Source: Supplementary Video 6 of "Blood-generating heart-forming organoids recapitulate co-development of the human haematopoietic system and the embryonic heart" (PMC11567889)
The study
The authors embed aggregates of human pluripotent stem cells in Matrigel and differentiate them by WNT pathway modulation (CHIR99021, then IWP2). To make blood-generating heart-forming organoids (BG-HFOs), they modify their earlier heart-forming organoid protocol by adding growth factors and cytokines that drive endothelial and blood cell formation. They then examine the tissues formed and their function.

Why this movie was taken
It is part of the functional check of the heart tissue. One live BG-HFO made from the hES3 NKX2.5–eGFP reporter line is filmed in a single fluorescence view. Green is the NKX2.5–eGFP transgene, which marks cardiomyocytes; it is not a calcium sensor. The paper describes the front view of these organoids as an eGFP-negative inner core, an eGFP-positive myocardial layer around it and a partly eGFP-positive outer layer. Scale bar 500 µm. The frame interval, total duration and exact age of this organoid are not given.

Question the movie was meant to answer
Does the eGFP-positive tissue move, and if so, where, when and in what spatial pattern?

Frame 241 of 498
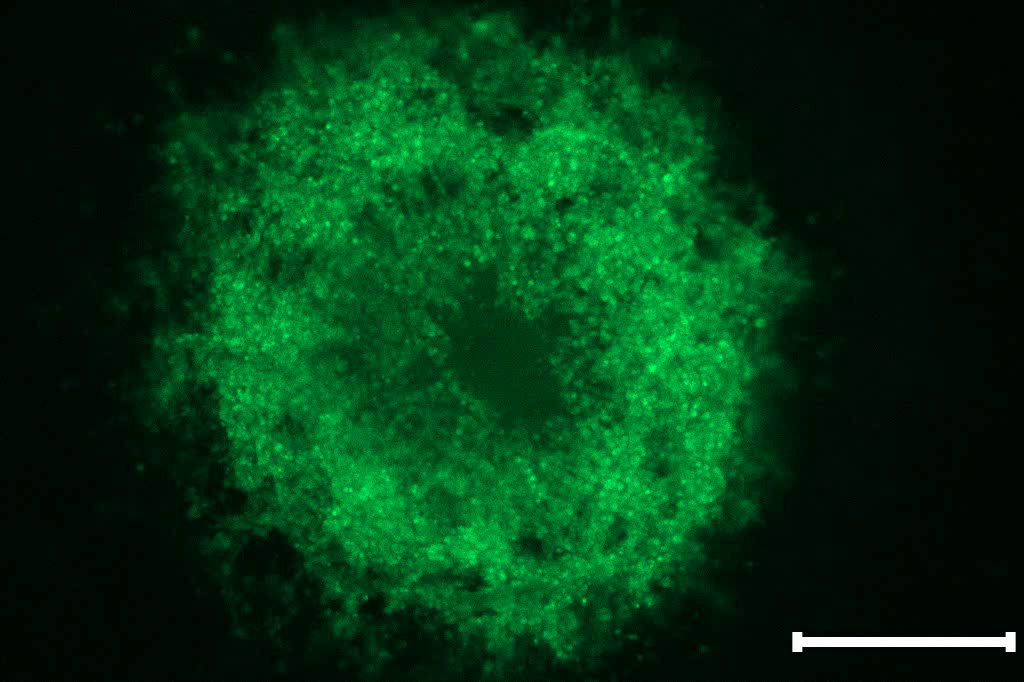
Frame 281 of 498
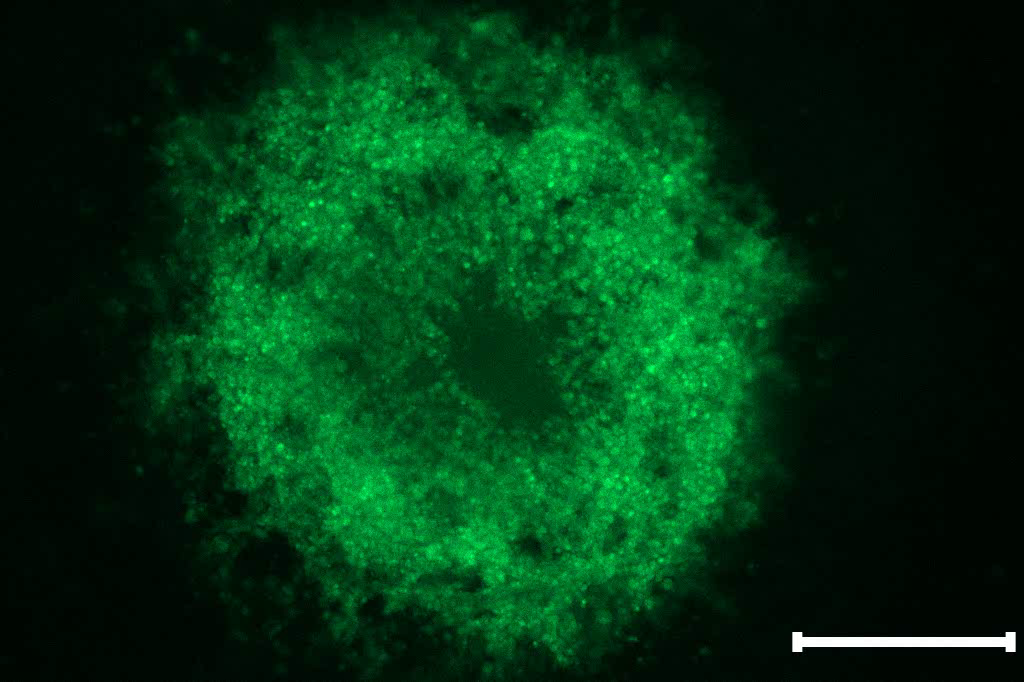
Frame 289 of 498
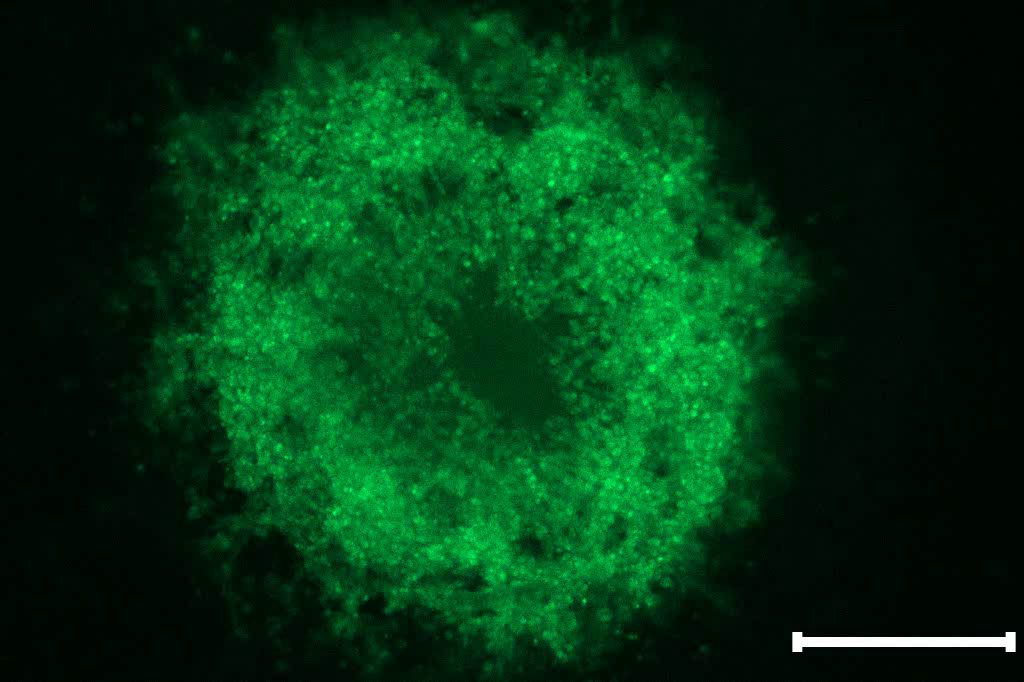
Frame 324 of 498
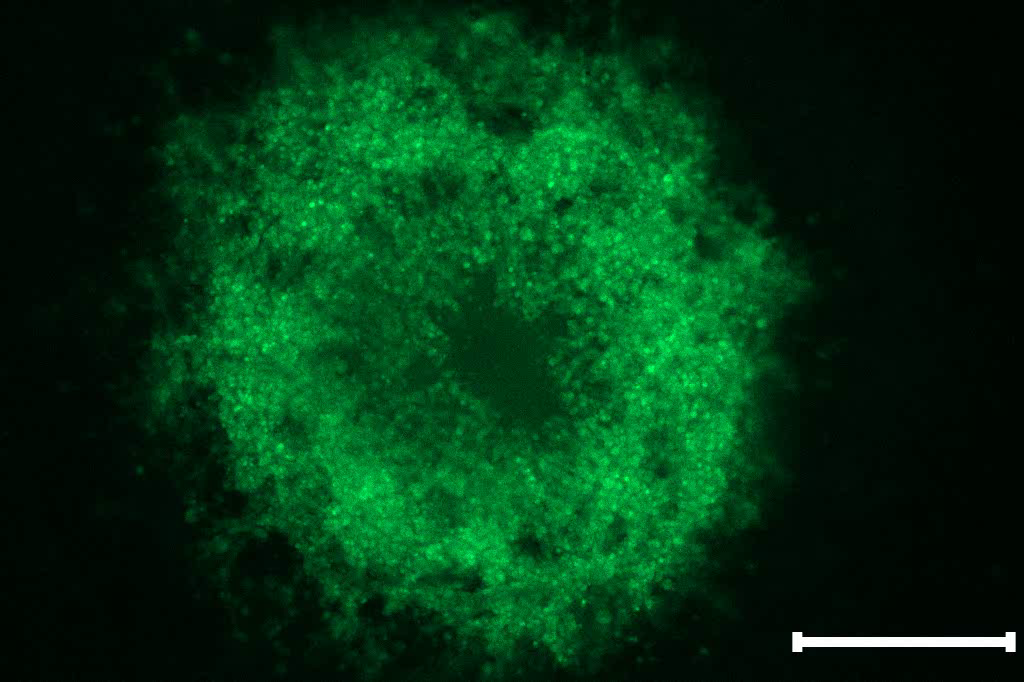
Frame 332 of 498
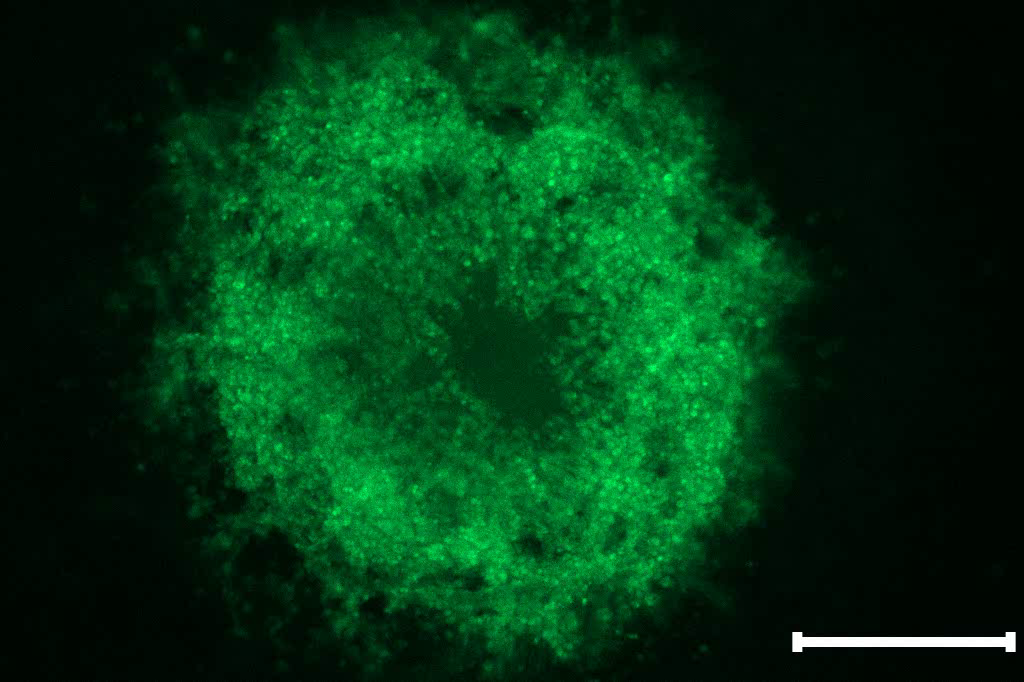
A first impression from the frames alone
A smooth ramp of shortening intervals ends in an abrupt near-halving. Seen in frames: successive intervals are about 51, 48, 44, 39 and 34, falling by roughly 3-5 frames per beat. They then drop to 18, followed by 28, 17, 19 and 17. The starting wall and beat size stay the same. A single pacemaker warming smoothly would explain the ramp but not the jump. Speculative inference: a hidden source may fire about twice per visible beat, at roughly 25 falling to 17 frames, with alternate impulses failing to leave it (2:1 exit block) until conduction becomes 1:1. The isolated early 28-frame interval could then be one impulse that got through. The late 28-frame interval does not fit neatly. Relief of block at a faster source rate is also unusual, because block generally worsens with rate, so excitability would have to improve as well. Two nearby pacemakers taking turns, or abrupt mode switching in one, are alternatives.

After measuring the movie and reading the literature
Heart organoid speeds up, then abruptly jumps faster
In one movie of one beating heart organoid, the pauses between beats shortened smoothly and then abruptly became about half as long; the movie cannot say whether a hidden faster pacemaker was being half-blocked or the pacemaker simply fires irregularly.

Untested first: no voltage or calcium was recorded in this organoid, so the cause of the jump cannot be tested here.

What is seen: one organoid beats fourteen complete times. From frame 234 its pauses shorten steadily (48, 44, 39, 34 frames), then drop to 18, followed by 28, 17, 19 and 17. Continuing the ramp would have given about 29.5. The camera probably did not create this. There are no repeated frames, beat width changes by only about 8% across the jump, and brightness fades evenly through the long rests, though too noisily to check the short ones. By eye the right side leads in 14 of 14 beats; the automatic earliest block instead fell in the dim core in all 14, where tracking is poor, so the site is coarse. Contraction is slightly smaller after the jump.

The proposed cause is a hidden source firing twice per visible beat. Averaged over 8 long rests, the right wall shows 0.0014 +/- 0.0009 of a beat at the midpoint. A planted 5% twitch over about 220 um was only marginally separable and a 10% one was clear. This excludes a moderately large contracting source, not a small, silent or out-of-focus one.

The arithmetic is mixed. The early short pair equals three cycles of 24.6 frames beside halves of 24.4 and 24.2, which fits a blocked source. The late pair gives 15.3 between 17.1 and 17.7, which does not. A free ratio gives 1.64 (1.27-2.12); an integer model beats a plain trend, but its labels were chosen after the fact.

Four of five sister movies could be timed. Two also change rate abruptly, with ratios from 1.6 to 2.2, some close to two, and two are steadier; none shows the smooth shortening ramp. Three or so small patches in Video 1 show calcium rises that do not spread. Such local activity therefore occurs in one BG-HFO, but nothing shows that it paces the ring.

The source paper gives contraction patterns and mean beats per minute, not intervals. The nearest relative is the HFO paper; irregular beating of stem-cell-derived cardiomyocytes and rate doubling from exit block in a patient are known. My search found no spontaneous ramp and jump in a heart organoid, but it was limited.

Verdict: timing confirmed in one movie; ordinary irregular pacing about 68%, exit block about 17%. Voltage imaging of the right wall during long rests would settle it.

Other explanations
1. Hidden faster source, 2:1 exit block relieved to 1:1 (first reader). About 0.17.
FOR: 34.1/2 = 17.07 matches the later 17-19 frames; early 27.8 + 45.9 = 3 x 24.6 beside 48.9/2 = 24.4 and 48.4/2 = 24.2, as a 3:2 Wenckebach cycle would give (post hoc, 1 of 2 such pairs); near-twofold changes in two other organoids. Small patches with isolated, non-spreading calcium rises exist in Video 1: about 3 clear ones, an outer-edge patch near frames 20 and 69 that does not fire with the ring, a ring-edge spot at 75-76, another at 25. One organoid, cell type unknown, not periodic, not shown to pace anything.
AGAINST: the late pair fails (18.1 + 27.9 = 3 x 15.3, between 17.1 and 17.7). Averaged over 8 long rests, the right wall midpoint is 0.0014 +/- 0.0009 of a beat, where the filter returns only half of a planted amplitude and blocks are not independent, so the error is too small. A planted 5% twitch over a 3x3-block patch (about 220 um, one location) came back as 0.025 on average, equal to the largest unplanted right-wall block (0.025); 2% was not separable, 10% (0.048) was. So roughly 5-10% of a beat over about 220 um is the honest limit. A smaller, silent or out-of-focus source is not excluded. Loss of block at a faster rate is unusual.

2. Two nearby pacemakers taking turns. About 0.12. Coarse, same-side onset and low frame rate cannot separate them.

3. Timing artefact. About 0.03 (a check against).

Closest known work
Nearest, opened: PMC8192303, the HFO paper: same organoid family, circular beating and wave propagation from an initiation point. Differs: no interval analysis in the passages read.
PMC6773847 (opened by keyword): beat rate variability in hESC/hiPSC cardiomyocytes on electrode arrays; cites Mandel 2012 on beat rate variability and power-law behaviour (not opened). Same: irregular spontaneous intervals. Differs: no organoid, no ramp then jump found.
PMC8178324 (opened by keyword): interval CV in mouse primary and hES cardiomyocyte clusters. No abrupt halving found.
PMC12900431 (opened by keyword): stimulated hiPSC-CM spheroids and modelled arrhythmias, locking ratios including 2:1. Differs: external stimuli.
PMC13420546 (opened): patient with abrupt doubling of heart rate (PP 1,510 to 760 ms) read as relief of 2:1 sinoatrial exit block. Same rhythm signature as the hypothesis; differs in tissue, and no 1.6-fold interval.
PMC11838751, PMC6403385: abstracts only.
Left as new: one spontaneous ramp-then-jump in one heart organoid, described but unexplained.

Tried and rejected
- Duplicate or dropped frames: no duplicates; width and fading roughly steady.
- Initiation shift at the jump: none visible by eye; regional averages not computed.
- Mid-rest twitch: no regional event. Block scan is noisy: single-window block maxima reach 0.37-1.8 beats, midpoint block maxima 0.05-0.18 and, in one interval with a single window, 0.86; after averaging 8 intervals blocks range from -0.096 to +0.088. Symmetric extremes are read as tracking noise (inference).
- Integer-multiple model: rms log residual 0.13, or 0.10 when the late 28 is forced to two cycles; better BIC than a plain trend but labels were picked post hoc.
- Video 1: first block scan included background and is discarded for checks. Events at frames 11-13 and 41 are probably residual beat decay, and the trace at 397,341 probably movement (inference). Video 1's 30-frame interval begins at the start of the recording and is approximate.

